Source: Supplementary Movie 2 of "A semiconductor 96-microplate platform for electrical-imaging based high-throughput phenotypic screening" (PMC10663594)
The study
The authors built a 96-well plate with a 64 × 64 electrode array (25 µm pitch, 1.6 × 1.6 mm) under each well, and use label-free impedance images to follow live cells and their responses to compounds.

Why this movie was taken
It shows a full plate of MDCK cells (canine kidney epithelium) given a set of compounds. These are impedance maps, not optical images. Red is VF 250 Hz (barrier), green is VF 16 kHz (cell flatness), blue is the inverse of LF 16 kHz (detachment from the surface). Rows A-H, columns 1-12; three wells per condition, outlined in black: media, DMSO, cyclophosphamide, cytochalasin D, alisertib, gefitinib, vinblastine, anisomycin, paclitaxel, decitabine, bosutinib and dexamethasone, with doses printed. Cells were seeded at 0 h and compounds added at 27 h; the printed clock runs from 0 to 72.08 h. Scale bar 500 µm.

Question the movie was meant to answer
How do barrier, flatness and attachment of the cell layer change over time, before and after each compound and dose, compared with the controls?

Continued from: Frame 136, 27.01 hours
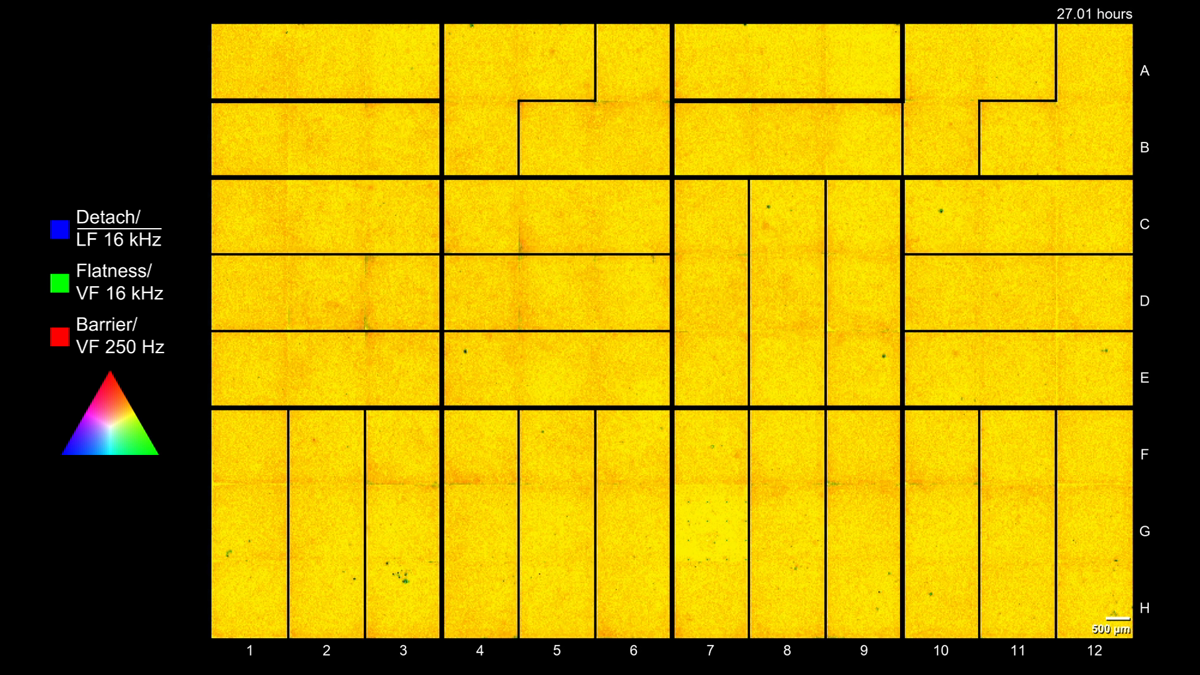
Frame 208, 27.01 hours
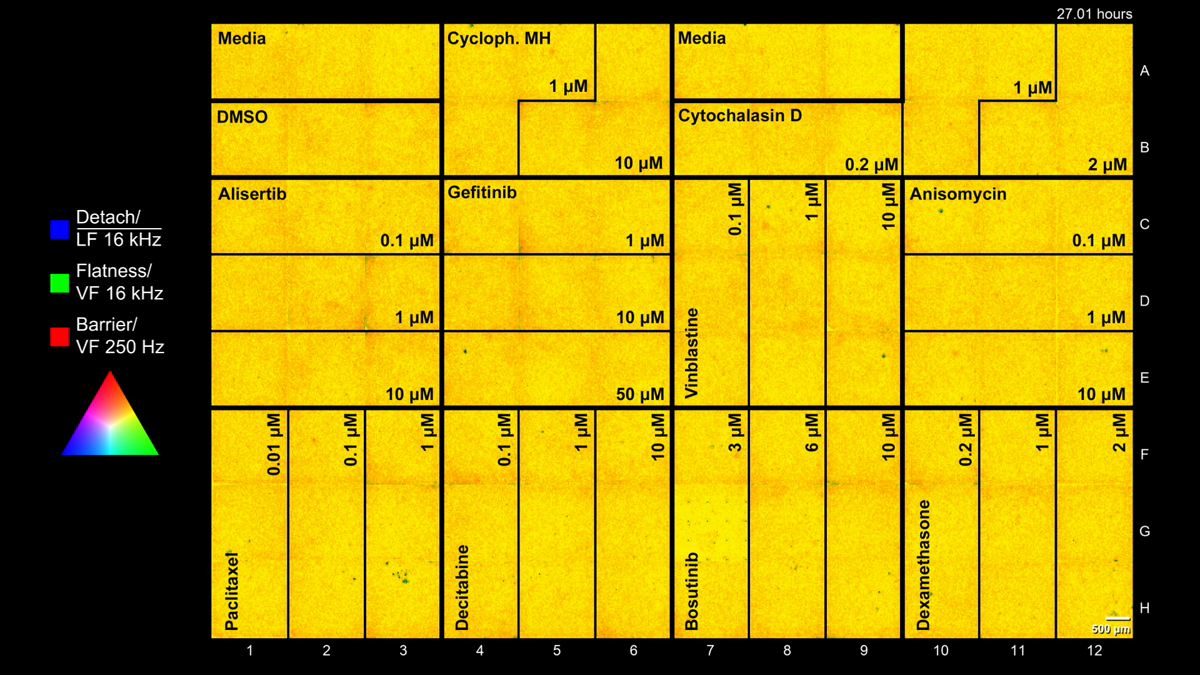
The MDCK sheet shows no change here because the movie holds the same clock time, 27.01 h, while the treatment names and doses appear. No biological time passes, so this says nothing yet about any compound.

The labels do show which groups inherit flaws in the epithelium. The H3 cluster, a seeding gap that never fully closed, lies in 1 µM paclitaxel, and G1's smaller one in 0.01 µM paclitaxel. Six single spots sit where a bubble or particle lay at 0 h: E4 (50 µM gefitinib), C8 and E9 (1 and 10 µM vinblastine), C10 and E12 (0.1 and 10 µM anisomycin) and H10 (0.2 µM dexamethasone). G7's probable electrode dots fall in 3 µM bosutinib. Detachment at these sites predates treatment, so a drug effect should appear as new or growing defects, preferably shared by all three wells of a dose.

Two media triplets and one DMSO triplet start equally sealed. They should help separate compound action from vehicle effects, handling during addition and the sheet's own continued maturation.

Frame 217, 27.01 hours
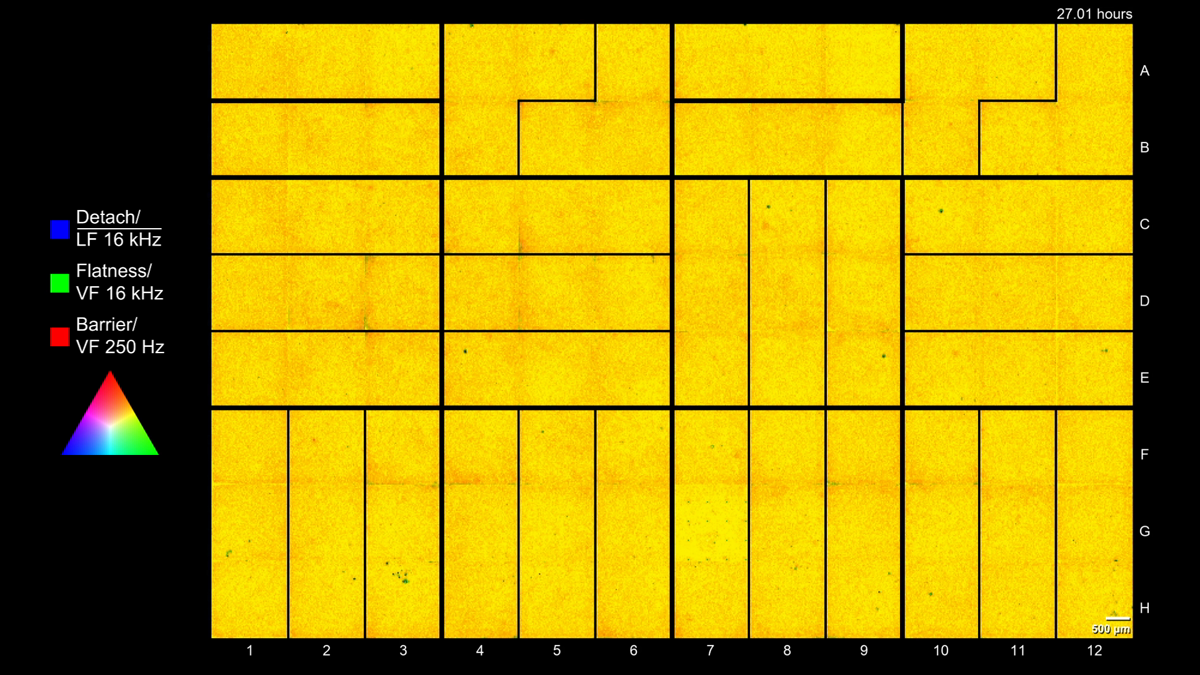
The MDCK sheet is unchanged because the clock stays at 27.01 h while the treatment labels fade. Barrier, flatness and attachment match the previous frame in every group, so this pause carries no information about how fast any compound acts.

Each inherited flaw covers only a few electrodes within an otherwise sealed layer, so probably one cell or a small cluster is missing or poorly attached there. The two media triplets, the DMSO triplet and the cytochalasin D wells have almost no such defects, which makes early change there the easiest to read once the clock restarts.

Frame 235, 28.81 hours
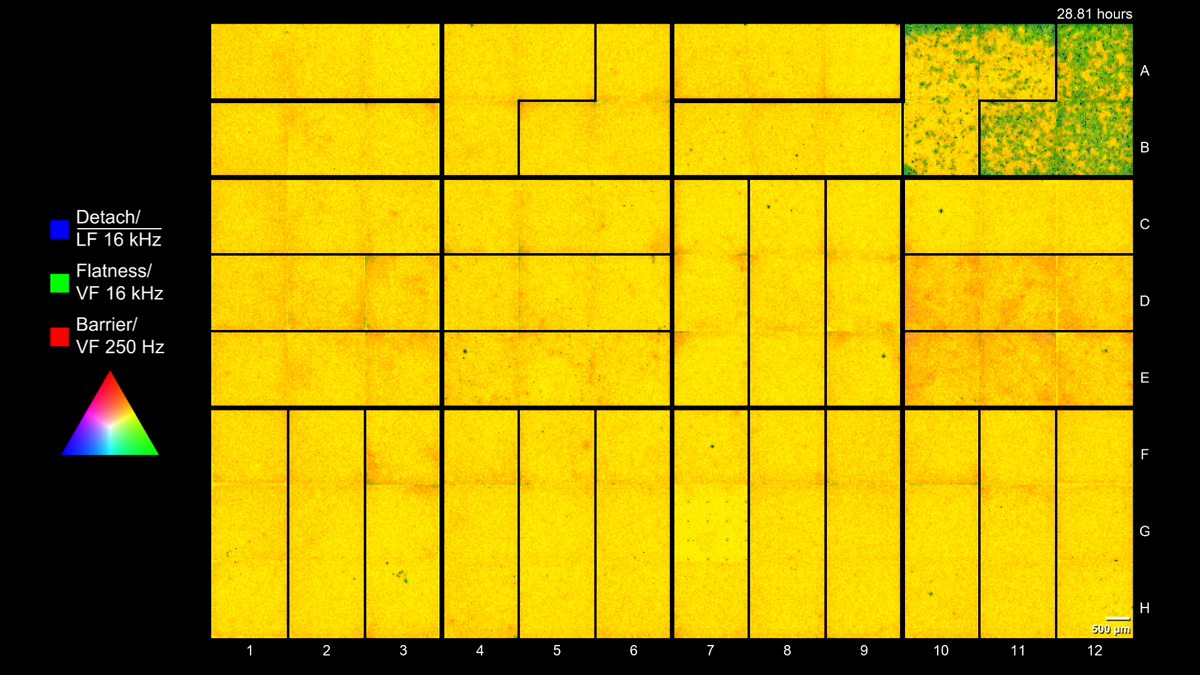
The two stronger cytochalasin D groups tear open within two hours, while most other epithelia hold. Scattered small gaps appear in A12, B11 and B12 by 28.06 h; by 28.81 h these wells lose barrier across more than half of their area, about 80% in A12 and B12. Flatness falls less, and the detachment signal rises only slightly. A10, A11 and B10 follow later and less fully, as expected of a weaker dose. Cytochalasin D caps actin filament ends, so the actin belts supporting junctions probably collapse and neighbours pull apart before adhesion is lost.

At 1 and 10 µM anisomycin (D10-E12), flatness drops by about 9% by 28.81 h, but not at 0.1 µM. Barrier stays at the display ceiling, so whether junctions also tighten is hidden. Cells may contract or round slightly through ribotoxic stress signalling. Gefitinib at 50 µM shows only faint speckling.

In nearly all wells, controls included, flatness steps up by about 3% at 27.56 h and then eases back, suggesting disturbance from compound addition rather than drug action.

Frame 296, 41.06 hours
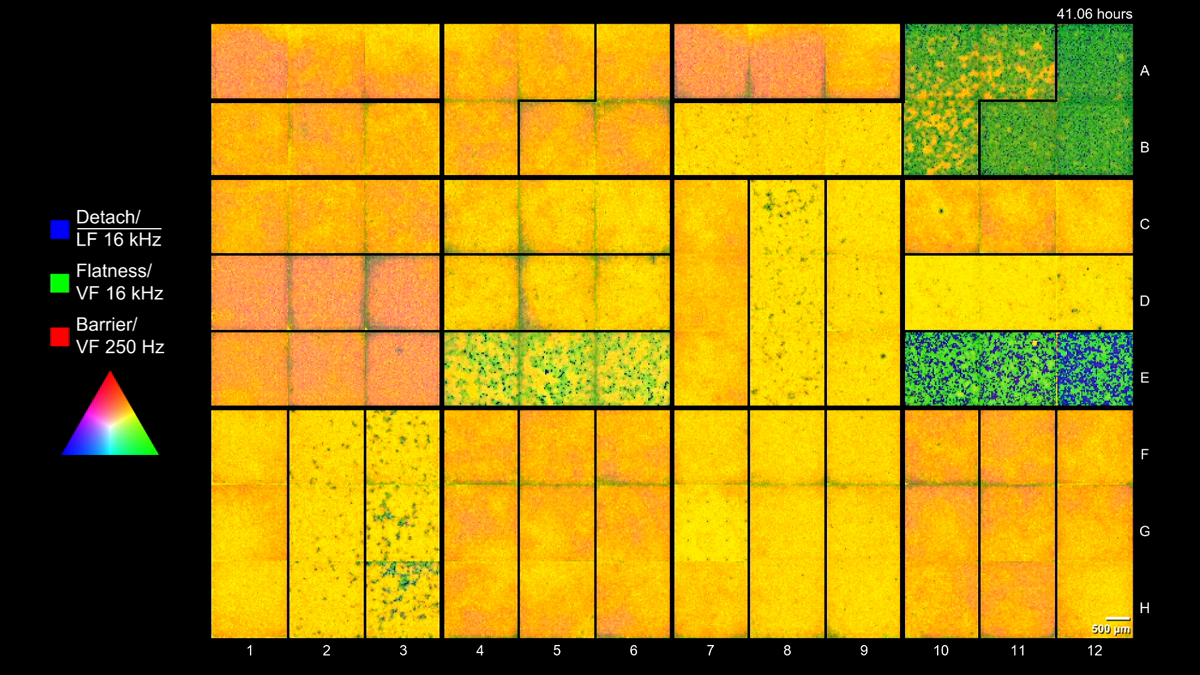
The epithelia now fail by different routes. At 10 µM anisomycin, flatness stays low, barrier collapses between about 31 and 35 h, and detachment spreads from about 37 h, most completely in E12. Blocked translation probably depletes short-lived junction and survival proteins, while ribotoxic stress promotes apoptosis. The 1 µM sheets regain flatness, develop small defects around 33-37 h, then largely reseal.

Cytochalasin D at 2 µM abolishes most barrier by 30.81 h, then plateaus with flatness dominant: junctions fail while many cells stay attached. At 1 µM, barrier is lowest near 34 h, then islands regrow. Gefitinib at 50 µM perforates its sheets until about 34 h, then they partly reseal. Both recoveries show survivors rebuilding junctions with drug probably still present.

Scattered holes appear later with 0.1 and 1 µM paclitaxel (about 33-35 h) and 1 µM vinblastine (about 37 h). That delay fits cells arresting as they enter mitosis, but 10 µM vinblastine shows fewer holes, so dose response is not simple.

Alisertib at 1 and 10 µM lowers flatness and raises diffuse detachment in most wells from about 30-34 h. Media, DMSO and 0.1 µM alisertib follow mostly at 37-43 h, which points to a dose-linked effect, although D1-D3 started slightly less flat.

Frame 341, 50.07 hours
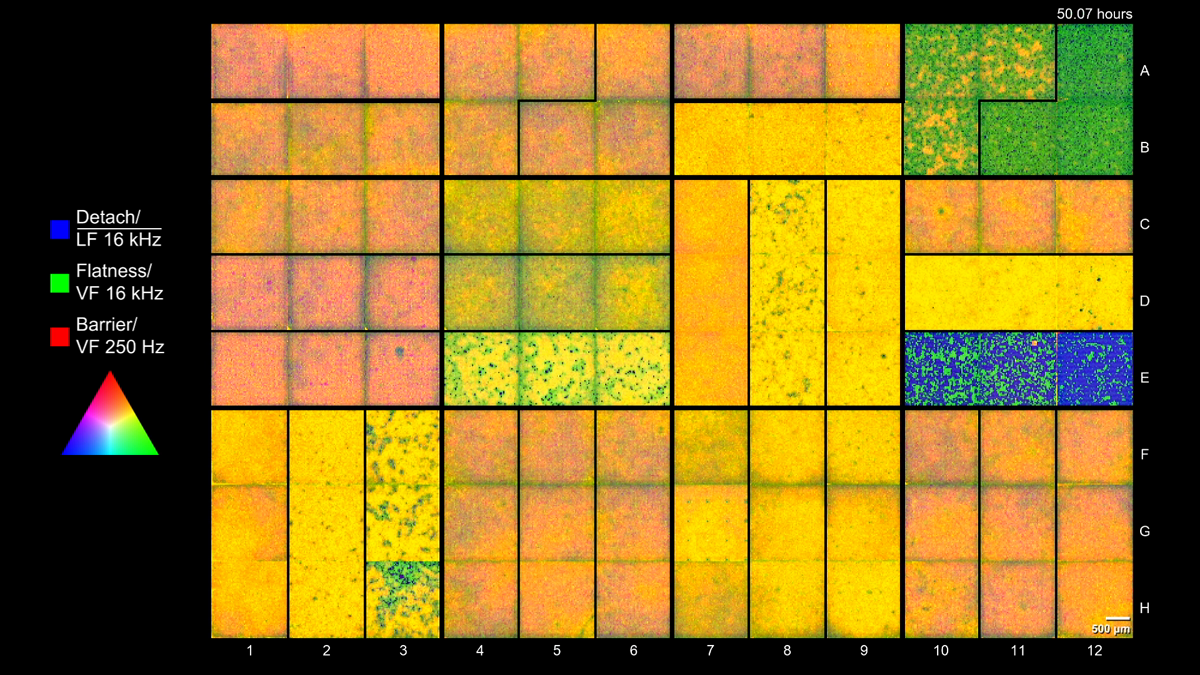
Cell loss and repair now pull the treated epithelia apart. At 10 µM anisomycin, detachment keeps spreading from existing gaps until it nearly fills E12 and leaves only flat islands in E10-E11, so cells that lost their barrier are probably now dying and releasing their adhesions. The 1 µM sheets stay closed. At 50 µM gefitinib, barrier islands keep widening between the persistent holes, while the islands at 1 µM cytochalasin D stop growing.

Paclitaxel separates by dose: holes shrink in the 0.1 µM sheets but enlarge and join at 1 µM. Survivors may slip out of mitotic arrest and respread, while death outpaces repair at the higher dose. Vinblastine at 1 µM stays perforated.

Controls also change without opening holes: flatness falls, diffuse detachment signal rises, and from about 47-50 h barrier drops too. Crowding into taller cells, or fluid beneath them, could do this. Lower-dose gefitinib (C4-D6) loses flatness and attachment later than controls, from about 44 h, but its barrier drops slightly sooner, first at array edges and then inward. Bosutinib wells lag the controls, with F7 and H7 the first of them to shift.

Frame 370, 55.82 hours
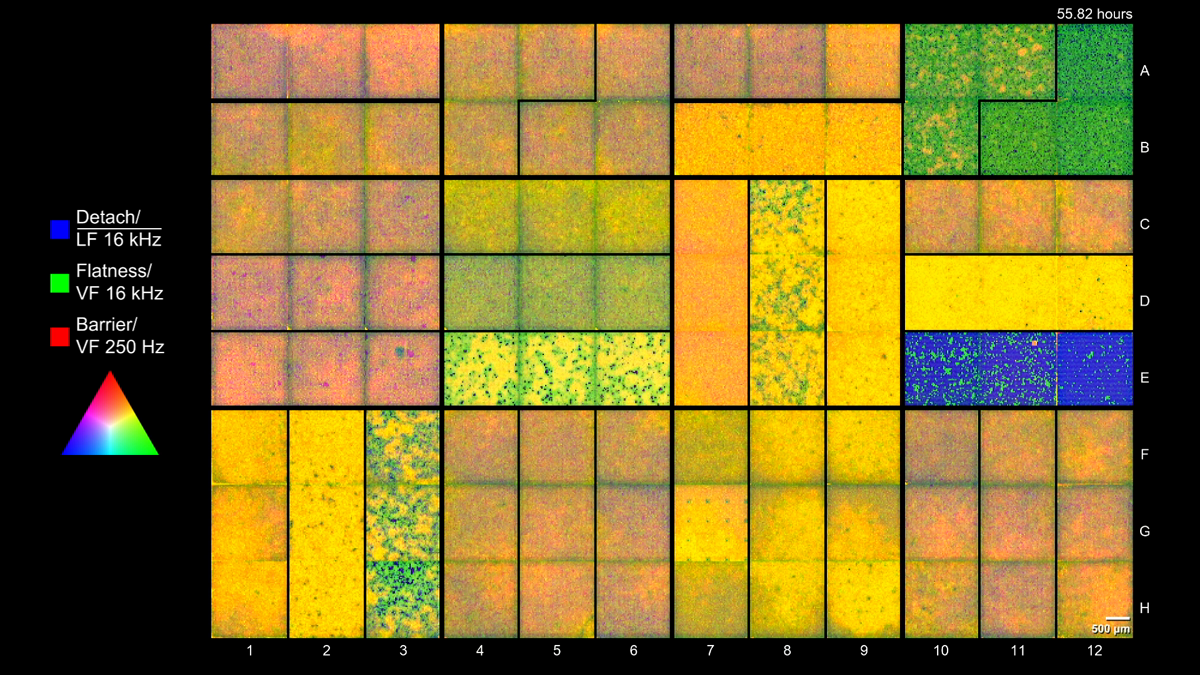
The microtubule poisons now drive most of the new damage. Holes multiply and join across the 1 µM vinblastine sheets (C8-E8), accelerating toward 55.8 h, and in 1 µM paclitaxel F3 and G3 erode toward H3's state. The drugs act oppositely on microtubule mass, yet both suppress spindle dynamics, so arrested cells probably die or slip into fragile, abnormal interphase cells faster than neighbours can close the gaps. The 10 µM vinblastine wells stay largely closed, so dose still does not predict damage; 0.1 µM paclitaxel keeps only small holes.

At 10 µM anisomycin, the last flat islands keep shrinking, leaving E12 almost bare and suggesting no effective repair. The regrown barrier islands at 1 µM cytochalasin D begin to fade.

Barrier keeps falling without tearing in controls and several other intact groups. The drop is deepest at 10 µM gefitinib, most uniformly in D4-D6, while 1 µM gefitinib is now close to DMSO; both keep more flatness than controls. Bosutinib at 6 and 10 µM lags well behind, so kinase inhibition seems to delay this shared change. In alisertib wells (D1-E3), small round spots of detachment with retained barrier begin to stand out.

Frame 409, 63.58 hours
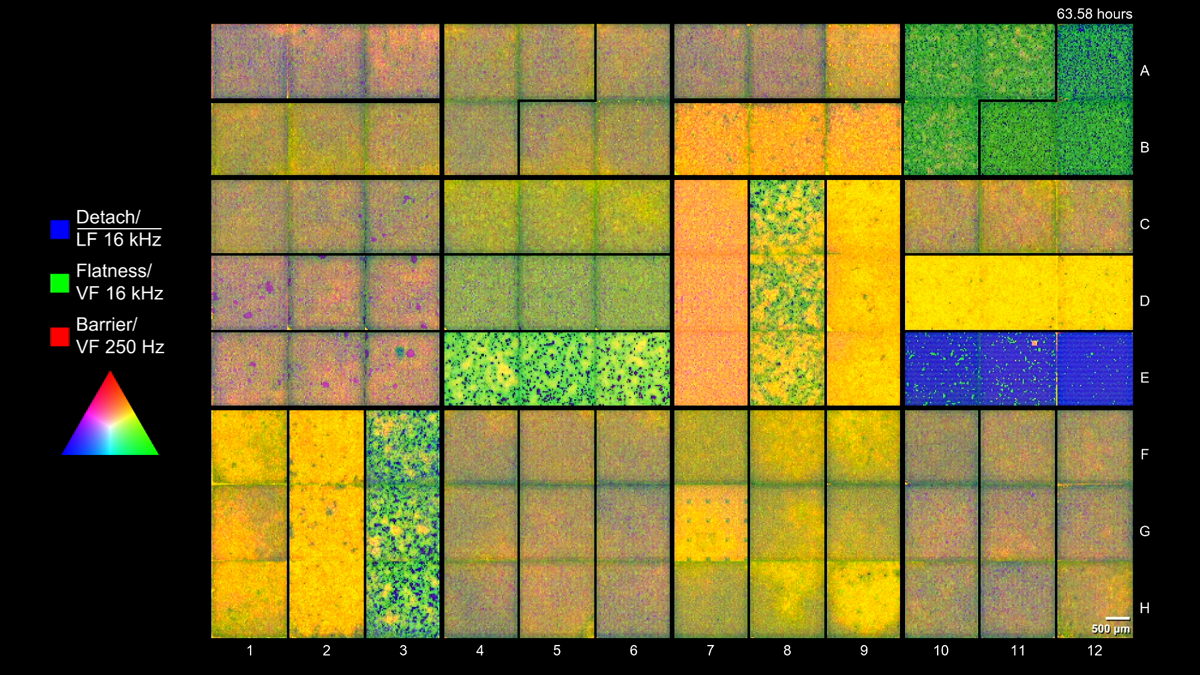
The MDCK sheets with open holes now lose their remaining barrier. At 50 µM gefitinib (E4-E6), barrier falls most visibly after about 59 h, reversing its earlier partial repair, while flatness survives between the holes. Survivors probably stay attached but lose junctional sealing, with enlarging gaps adding leakage. At 1 µM paclitaxel, F3 and G3 lose much of their barrier and H3 loses more, so the wells converge on scattered barrier islands. Vinblastine at 1 µM erodes further in C8 and D8, weaker-dose cytochalasin D islands fade, and the last flat patches at 10 µM anisomycin dwindle. At 0.2 µM, cytochalasin D sheets lose flatness and become finely mottled while barrier holds.

Alisertib sheets (D1-E3, fewer in C3) show enlarging round spots where detachment joins retained barrier. That combination fits domes, fluid-filled blisters that very confluent epithelia form [PMC10690596]: MDCK cells pump salt and water beneath a sealed sheet and lift it, whereas simple cell loss should reduce barrier. Local cell lifting remains possible, and E3's barrier-poor spot looks more like a leak.

Barrier keeps drifting down in controls, decitabine, dexamethasone and much of bosutinib, so that decline is largely shared.

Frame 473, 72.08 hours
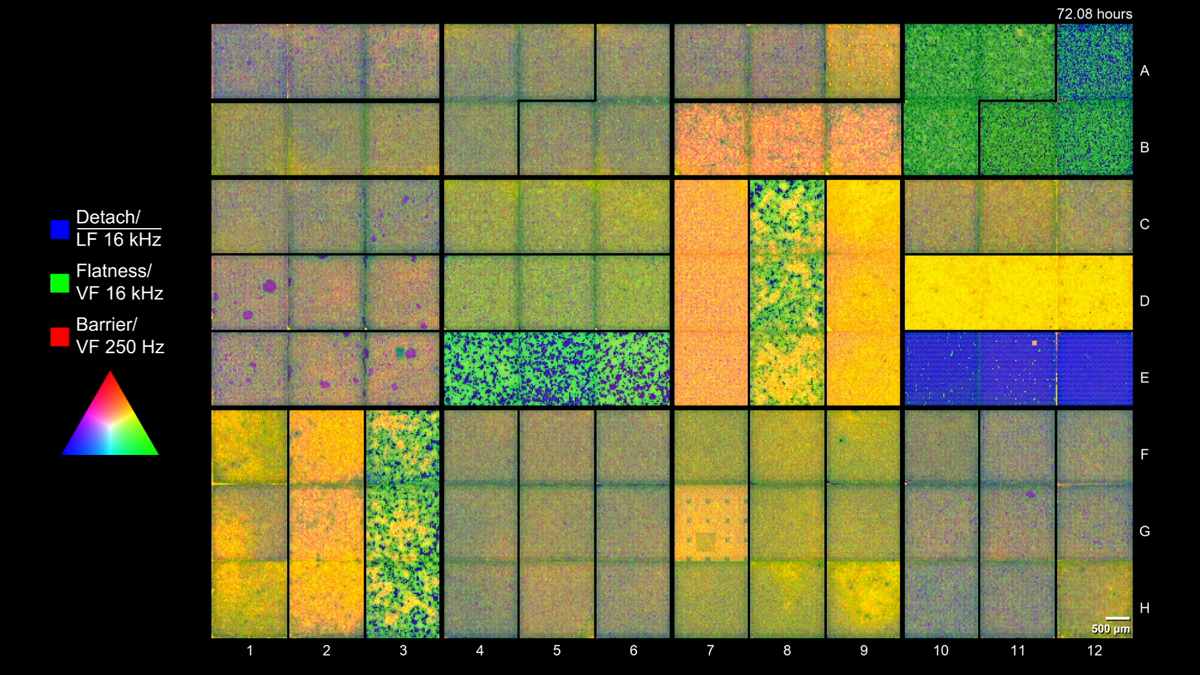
The MDCK sheets now divide into ones that fail and ones that partly rebuild. At 50 µM gefitinib (E4-E6), the last barrier islands vanish and holes multiply and merge, fastest after about 66 h, so cells that had lost junctional sealing now detach too, probably by dying. At 10 µM anisomycin almost no flat cells remain, and weaker-dose cytochalasin D wells lose their last barrier patches.

At 1 µM paclitaxel (F3-H3), barrier islands instead grow and join. In 1 µM vinblastine, E8 holds its barrier and its islands merge, while C8 and D8 keep losing barrier around the islands that remain. Survivors probably respread and rebuild junctions where enough neighbours are left, so loss does not always outpace repair.

The 0.2 µM cytochalasin D sheets (B7-B9) deepen their mottling, with low-barrier strands joining and mean barrier starting to fall near 70 h, so slow junctional weakening shows even at this dose. At 0.1 µM, paclitaxel sheets roughen and gain diffuse detachment signal.

Fewer, larger, rounder spots in D1 (1 µM alisertib) fit domes merging or collapsing; the largest reaches roughly 250 µm across. Controls keep drifting but stay closed as the recording ends.

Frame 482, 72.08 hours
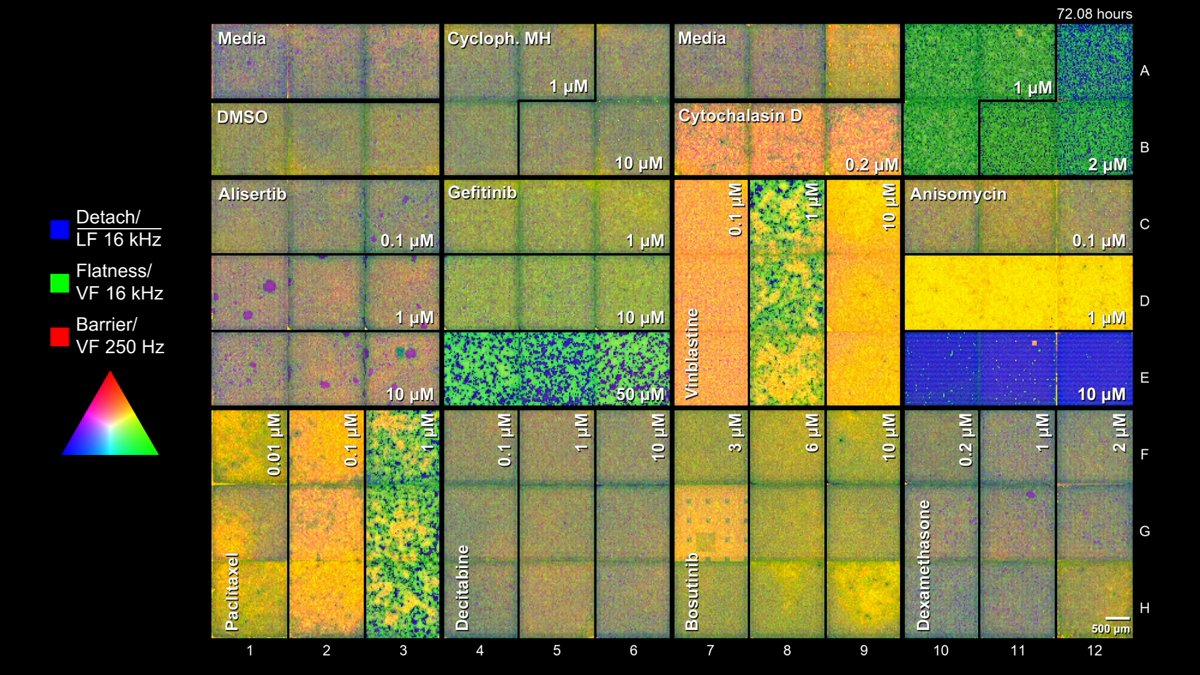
The MDCK sheets do not change here: the clock holds at 72.08 h while the treatment labels return, so no well gains or loses barrier, flatness or attachment.

The labels let the end states be ranked by dose. Cytochalasin D forms a graded series: at 0.2 µM (B7-B9) the sheet keeps a mottled barrier, at 1 µM mostly flatness survives, and at 2 µM detachment is more extensive. Probably, enough actin filaments escape capping at the lowest dose to hold the junctional belt together.

Cyclophosphamide (A4-B6) ends close to DMSO. It is a prodrug activated mainly by liver CYP2B6 [PMC4636385], which MDCK cells probably lack in sufficient amounts. Vinblastine stays non-monotonic, torn at 1 µM but closed at 0.1 and 10 µM. Anisomycin passes from control-like drift at 0.1 µM, through 1 µM sheets that keep nearly their pre-dose barrier, flatness and attachment, to near-total cell loss at 10 µM.

